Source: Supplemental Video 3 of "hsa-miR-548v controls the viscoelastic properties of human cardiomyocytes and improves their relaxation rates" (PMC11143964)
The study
The authors screen a library of human microRNA mimics in cardiomyocytes made from human induced pluripotent stem cells, looking for ones that change how the cells relax after contraction. They then test a selected mimic in three-dimensional engineered cardiac tissues.

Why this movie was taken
It belongs to a set showing engineered tissues imaged with a high-speed camera after about two weeks of culture, just before microRNA transfection, to record motion. The format matches the larger of two platforms, a strip about 1 cm long made of cardiomyocytes and fibroblasts in collagen and Matrigel, held in a silicone (PDMS) mold with flexible posts. Post-tip movement is used to calculate force. Single grayscale view, with no fluorescent marker. The cell line, any treatment and whether this recording is electrically paced are not stated for this file; macrotissue measurements were generally paced. No clock or scale bar is printed; frame interval unknown.

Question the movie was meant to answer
What motion, if any, do the tissue and its posts show over time, and is it regular and uniform?

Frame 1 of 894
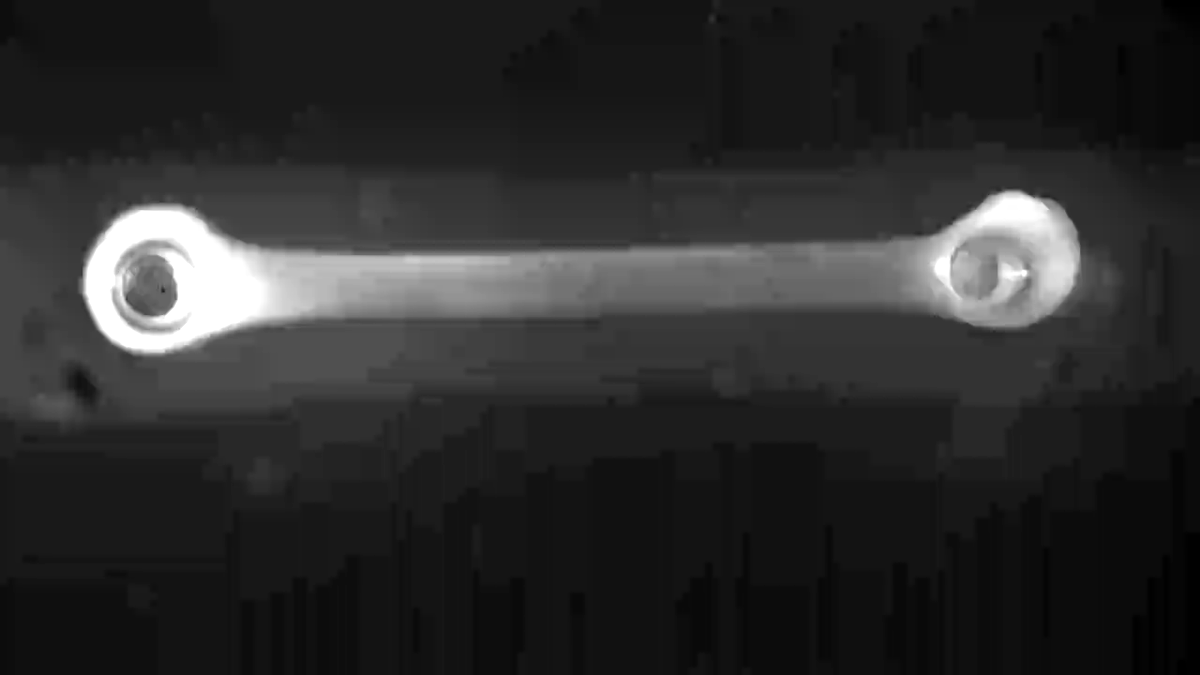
Human iPSC-derived cardiomyocytes and fibroblasts have built a continuous muscle strip here, anchored around two silicone posts. During culture, the cells in such tissues pull on the collagen-Matrigel gel and compact it, and the posts, by resisting, align the cells along the long axis. The result shows in this unlabelled view as a slender, smooth-edged shaft widening into a thick collar around each post, with no visible tear or thinned neck.

In a working tissue, each action potential lets calcium enter and triggers more release from the sarcoplasmic reticulum; calcium frees actin for myosin, the strip shortens and the post tips bend inward. As calcium is pumped away and cross-bridges detach, the elastic posts and matrix help re-lengthen it. Tip movement therefore reports both force and relaxation, the step the microRNA screen targets. This recording belongs to a set made before transfection, so it should serve as a baseline.

The tissue is probably already under resting tension: at one end the post's round face sits off-centre in its collar, toward the shaft, as expected if the post leans inward, although a tilted view or uneven collar could look similar. A single frame cannot separate diastole from contraction, or show whether the tissue beats.

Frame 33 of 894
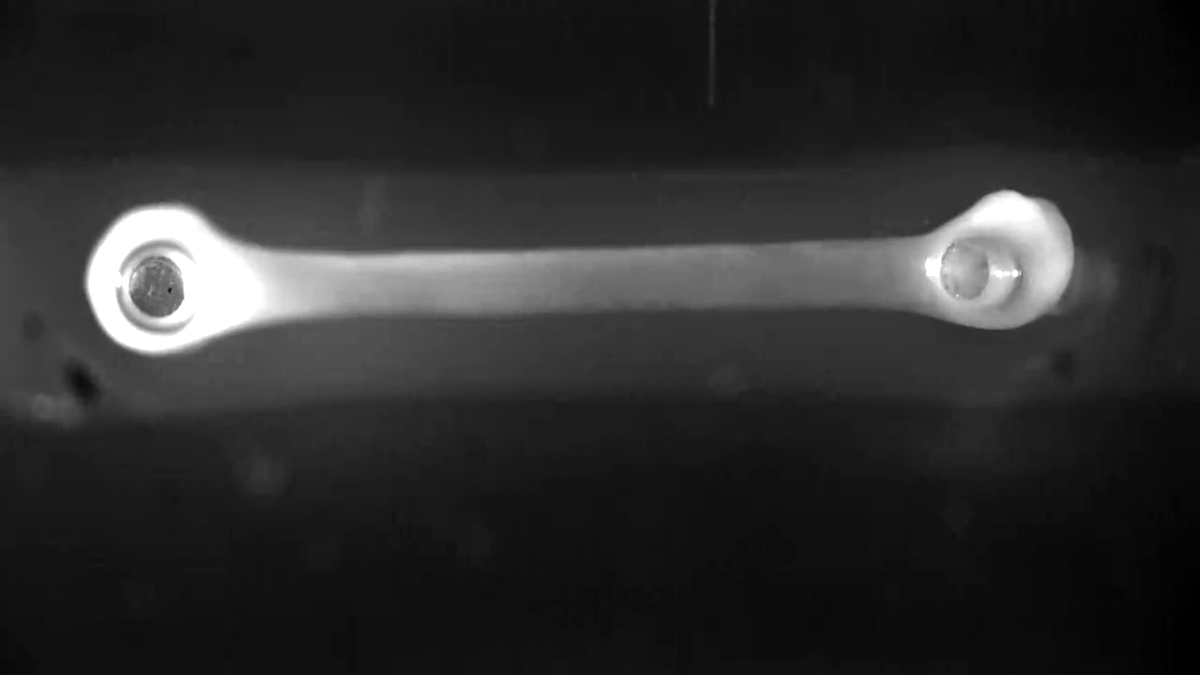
The strip contracts here: both ends move toward each other, so the tissue is actively shortening, not drifting. Most of the pull comes between about frames 6 and 17, and both posts bend in, the one opposite the off-centre face travelling about two-thirds as far. Shortening along one axis in a single stroke suggests that an action potential has spread through coupled cardiomyocytes, raising calcium and engaging cross-bridges almost together, though calcium is not imaged.

Tension along a slender strip should be nearly equal at its ends, so the unequal movement more likely reflects different post stiffness or viewing geometry than stronger cells at one end. At each end the post face travels farther than the collar's outer edge, as expected if the tip sits above the tissue and swings with the bend.

The strip stays shortest from about frame 19 to 25, then gives back roughly 30% of its shortening by frame 33, so relaxation is already under way. Frame 1 was therefore near diastole, although compression blurs the exact onset.

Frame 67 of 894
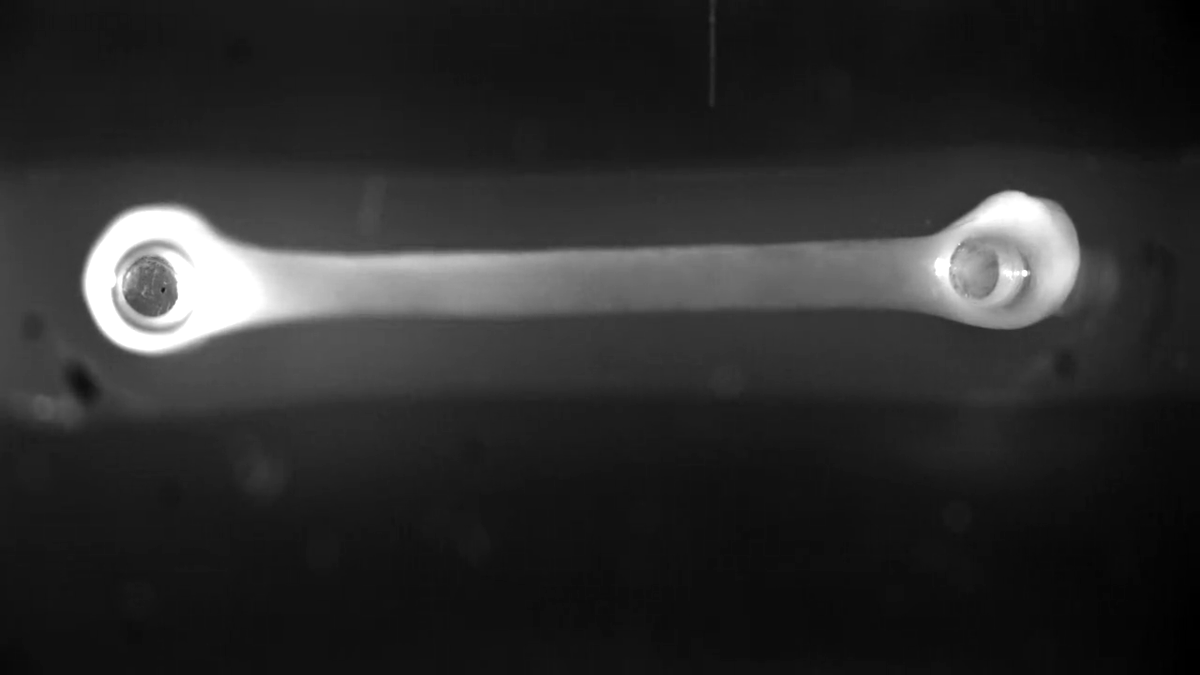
The strip relaxes and then rests. Both ends move apart, and most of this re-lengthening is over by about frame 44. After frame 50 the tissue holds almost still, so it is probably in diastole, with no second beat by frame 67. Shortening took about 11 frames, while the return from the peak near frames 22-25 takes at least twice as long and slows toward its end.

That is the usual pattern in heart muscle: cross-bridges engage quickly, but force falls only as SERCA and the sodium-calcium exchanger clear calcium and myosin detaches. The bent posts, acting as springs, then pull the strip out. This slower limb is the phase the microRNA screen targets, although motion alone cannot separate calcium removal from cross-bridge kinetics.

Both post tips recoil in the same proportion as they were pulled in. The off-centre post stays displaced toward the shaft even at rest, consistent with persistent passive tension.

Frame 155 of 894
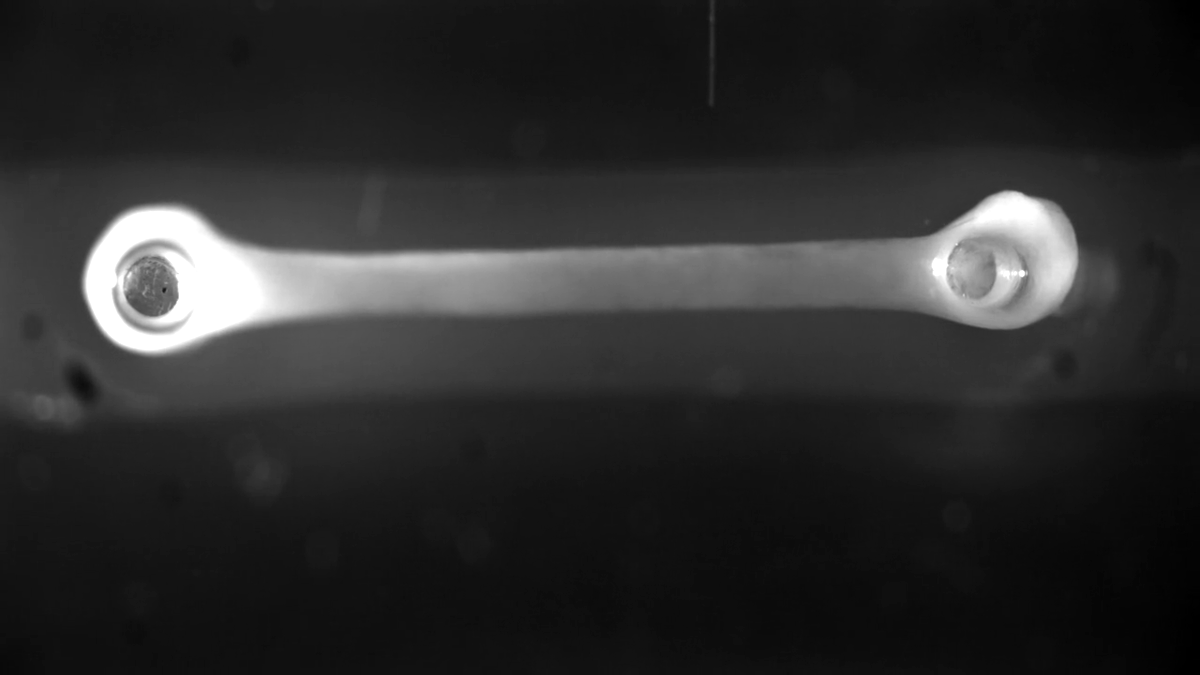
The tissue completes a second contraction-relaxation cycle and starts a third, so it beats repeatedly. From near rest at frame 89, both post tips move far inward by frame 97, and displacement peaks around frame 101. Because both ends join the same stroke, excitation probably still spreads through the strip via gap junctions. The shaft beside the off-centre post starts at most a frame or two ahead of the far end, close to the sampling limit.

About three-quarters of the recoil is over by frame 114, then it slows toward rest by about frame 130, as expected if calcium removal and cross-bridge detachment leave a slow tail. The strip then holds its diastolic length through frame 147, showing no obvious build-up of resting tension.

This beat reaches the same peak as the first but is much briefer, lasting 17 frames at half height against 27. The first beat matches it if every phase is stretched about 1.5-fold. Slower calcium removal should mainly prolong relaxation, so uneven frame timing at the start of the recording is the likelier cause. At frame 155 the tips have edged inward again, about 66 frames after the second onset, against about 84 for the first interval. That difference may share the same cause, so it is weak evidence of irregular beating.

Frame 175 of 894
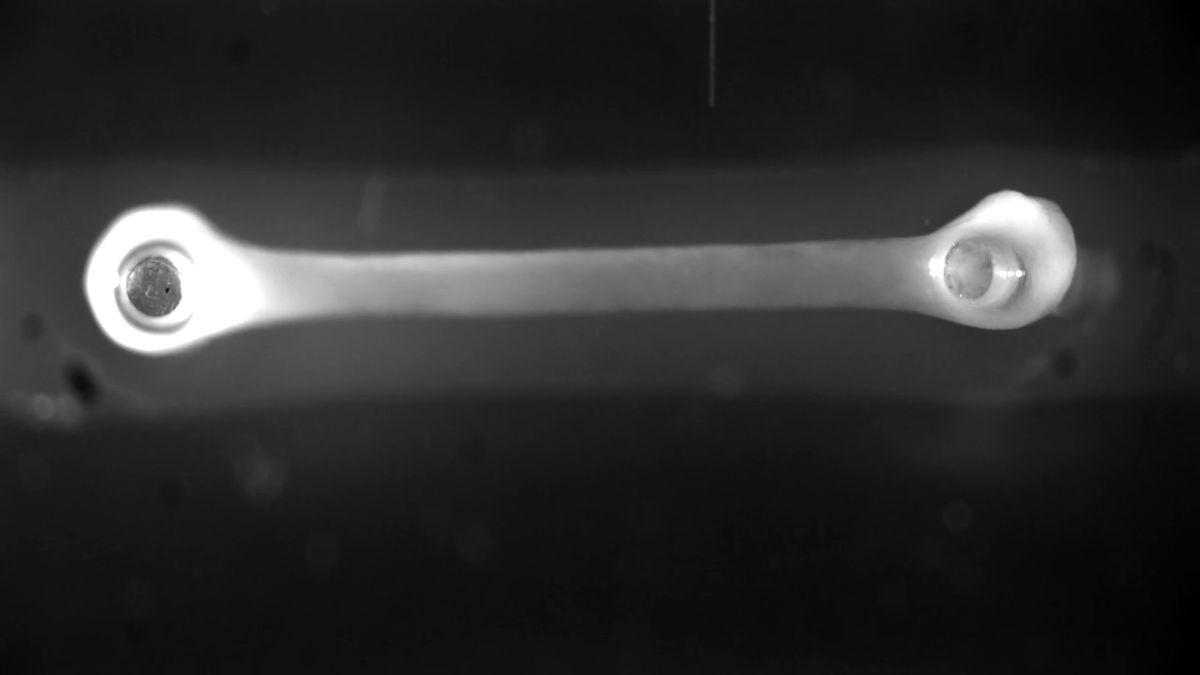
The strip completes the shortening of a third beat and is partway through relaxing, which confirms that the small inward shift at frame 155 was early contraction. Both post tips keep moving inward, reach their closest approach around frame 165, then recoil together. Both ends therefore still share one stroke, as expected if gap junctions carry excitation through the whole strip.

The fastest recoil comes between about frames 171 and 177, probably as calcium is pumped away and the bent posts stretch the weakening muscle. Frame 175 lies within this steep phase: about 40% of the shortening remains, so many cross-bridges are still carrying force.

Peaks now fall near frames 23, 101 and 165, giving intervals of roughly 78 and 64. The third beat is as brief as the second, which leaves the first as the only stretched one. Since that stretch could be a matter of frame timing, the longer first interval is weak evidence of irregular beating. Spontaneous pacemaking, common in immature iPSC-derived cardiomyocytes, and electrical pacing both remain possible.

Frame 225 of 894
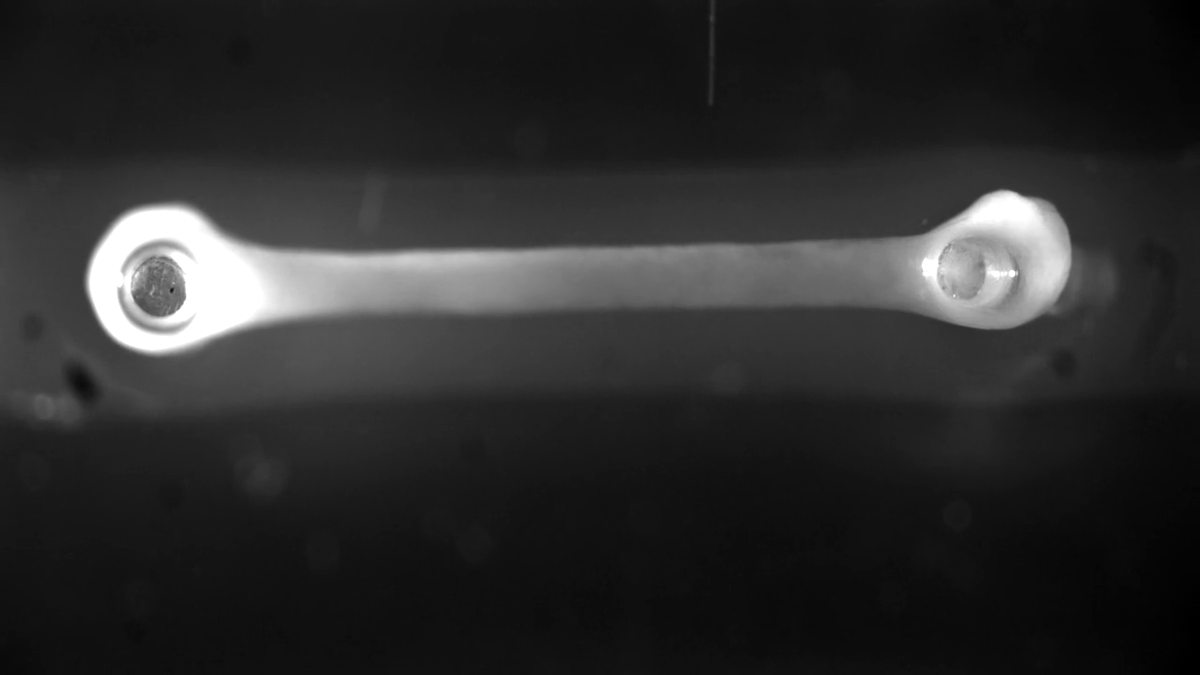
The strip finishes relaxing, rests, then starts a fourth beat. Both post tips recoil outward until about frame 192, with the late part slow as the remaining active force fades. The ends then hold nearly still through frame 213, probably true diastole: calcium has fallen enough for the muscle to reach a stable resting length before it is excited again.

A slight inward shift at frame 217 becomes a strong pull by frame 225, with both tips moving inward together. Force therefore again rises faster than it decays, as expected when calcium release recruits cross-bridges across electrically coupled cells. The order along the shaft has changed, however: the muscle beside the opposite post now reaches half its travel about two frames before the muscle beside the off-centre post, whereas in the second and third beats the off-centre end was level or slightly ahead. Excitation may have begun nearer the other end.

This onset also comes a little early, about 62 frames after the third against 66 before. An early beat with a changed order suggests a second initiation site, but both shifts are only a few frames, and voltage is not imaged.

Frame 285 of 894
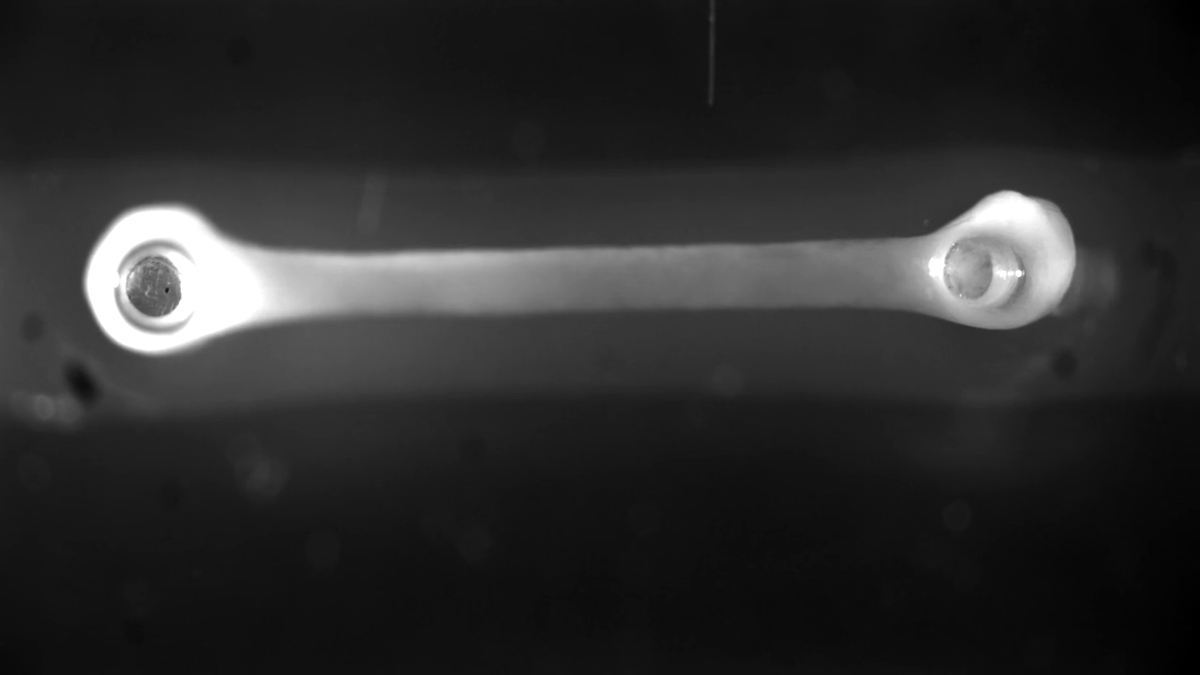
The strip relaxes from its fourth beat, rests, then begins a fifth. Both post tips are still pulled inward at frame 235, but by frame 245 they have returned almost to rest, so most force is lost within these ten frames as cross-bridges detach and the posts recoil. The ends then approach full rest and hold nearly still through frame 275. This steady diastolic length suggests that calcium is cleared between beats, with no visible build-up of resting tension.

By frame 285 both tips have moved inward again, about halfway to the displacement at frame 225, so the muscle is probably still shortening. Onset falls near frame 283, roughly 67 frames after the previous one, and the off-centre end of the shaft is again level with the other or slightly ahead.

The slightly early fourth beat is thus followed by an ordinary interval counted from that beat, not by a longer pause that would restore the old schedule. A spontaneous pacemaker reset by the early beat would do this. Regular pacing should have kept its own times, about three or four frames later, but that difference is close to the sampling limit.

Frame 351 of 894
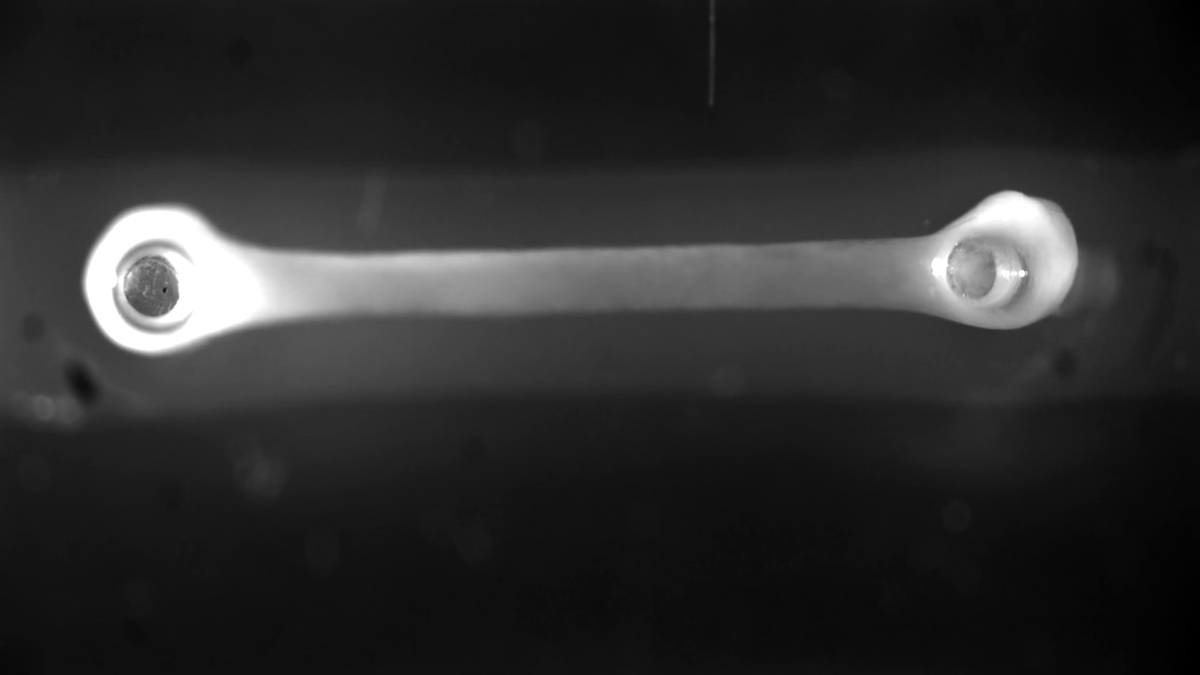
The strip completes its fifth beat, rests, and probably starts a sixth. Both post tips move farther inward from frame 285 to 296, confirming that the muscle was still shortening. About two-thirds of the visible displacement at the off-centre post is recovered by frame 307 and the rest by about frame 318. That fast-then-slow recoil again fits force falling as calcium is removed and cross-bridges detach, while the bent posts stretch the strip.

The tips then hold still through frame 340, so the tissue reaches a stable diastolic length before its next activation, with no sign of incomplete relaxation carrying over between beats.

At frame 351 both tips have edged inward again, less than at frame 285, as expected for early shortening. Onset between frames 340 and 351 gives an interval of roughly 65 frames, a fourth near-equal one. This strengthens the case for a steady rhythm, but regularity alone cannot distinguish electrical pacing from a stable intrinsic pacemaker.

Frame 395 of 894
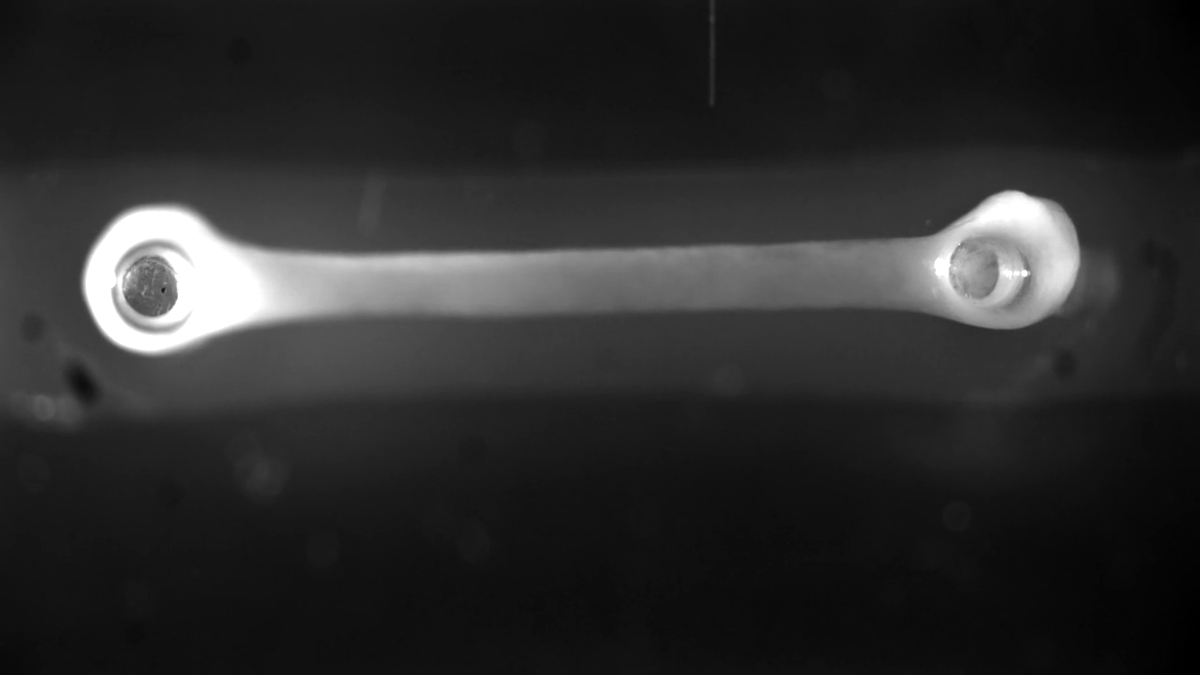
The strip completes its sixth beat and returns to rest, confirming that the small inward shift at frame 351 was early contraction. Most shortening comes by frame 358, displacement peaks around frame 363, and it is barely less at frame 366. The opposite post moves inward and recoils in step, so the whole strip still acts as one electrically coupled muscle.

Well over half of the displacement is recovered between frames 366 and 373, and little remains by frame 380. This steep early recoil probably marks calcium falling and cross-bridges detaching while the bent posts pull the muscle out; the small remainder fits the last active force fading.

Both tips then hold almost still through frame 395, so the strip again reaches a stable diastolic length. No early extra beat interrupts this rest. The sixth beat began near frame 350, so at recent intervals of roughly 62-67 frames the next onset would be expected around frames 412-417, a useful test of the steady rhythm.

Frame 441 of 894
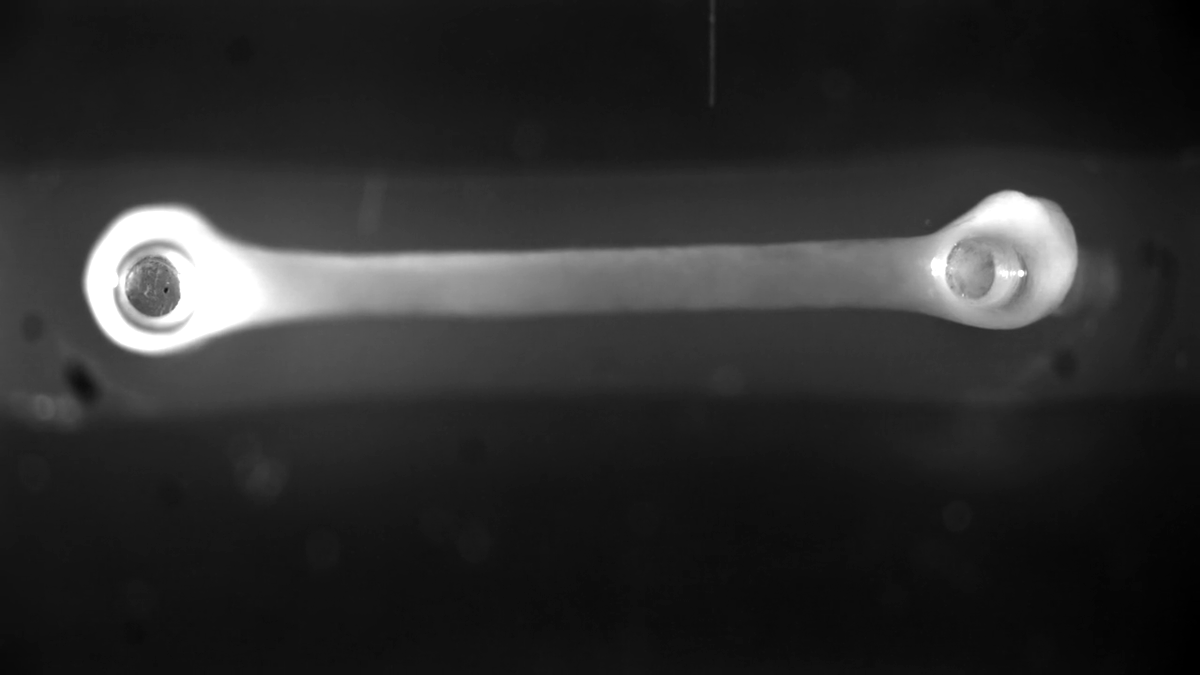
The strip holds its diastolic length, then fires a seventh beat close to the predicted time and is still relaxing at frame 441. Both post tips stay almost still through frame 410, and the off-centre post has barely edged inward at frame 418. It is then near full displacement by frame 426, so most shortening takes about eight frames, as expected when calcium release recruits cross-bridges nearly together. Both ends share the stroke.

The strip stays short through frame 433, with the peak somewhere between, then recovers roughly two-thirds of its displacement by frame 441. Both tips still sit slightly inward, probably because some cross-bridges remain attached while calcium is being cleared.

Onset between frames 410 and 418 lies at the late edge of my forecast, and the peak follows the sixth by about 65 frames. The steady rhythm therefore holds, although a slight slowing would be hidden by the sampling. Pacing and a stable intrinsic pacemaker remain equally possible.

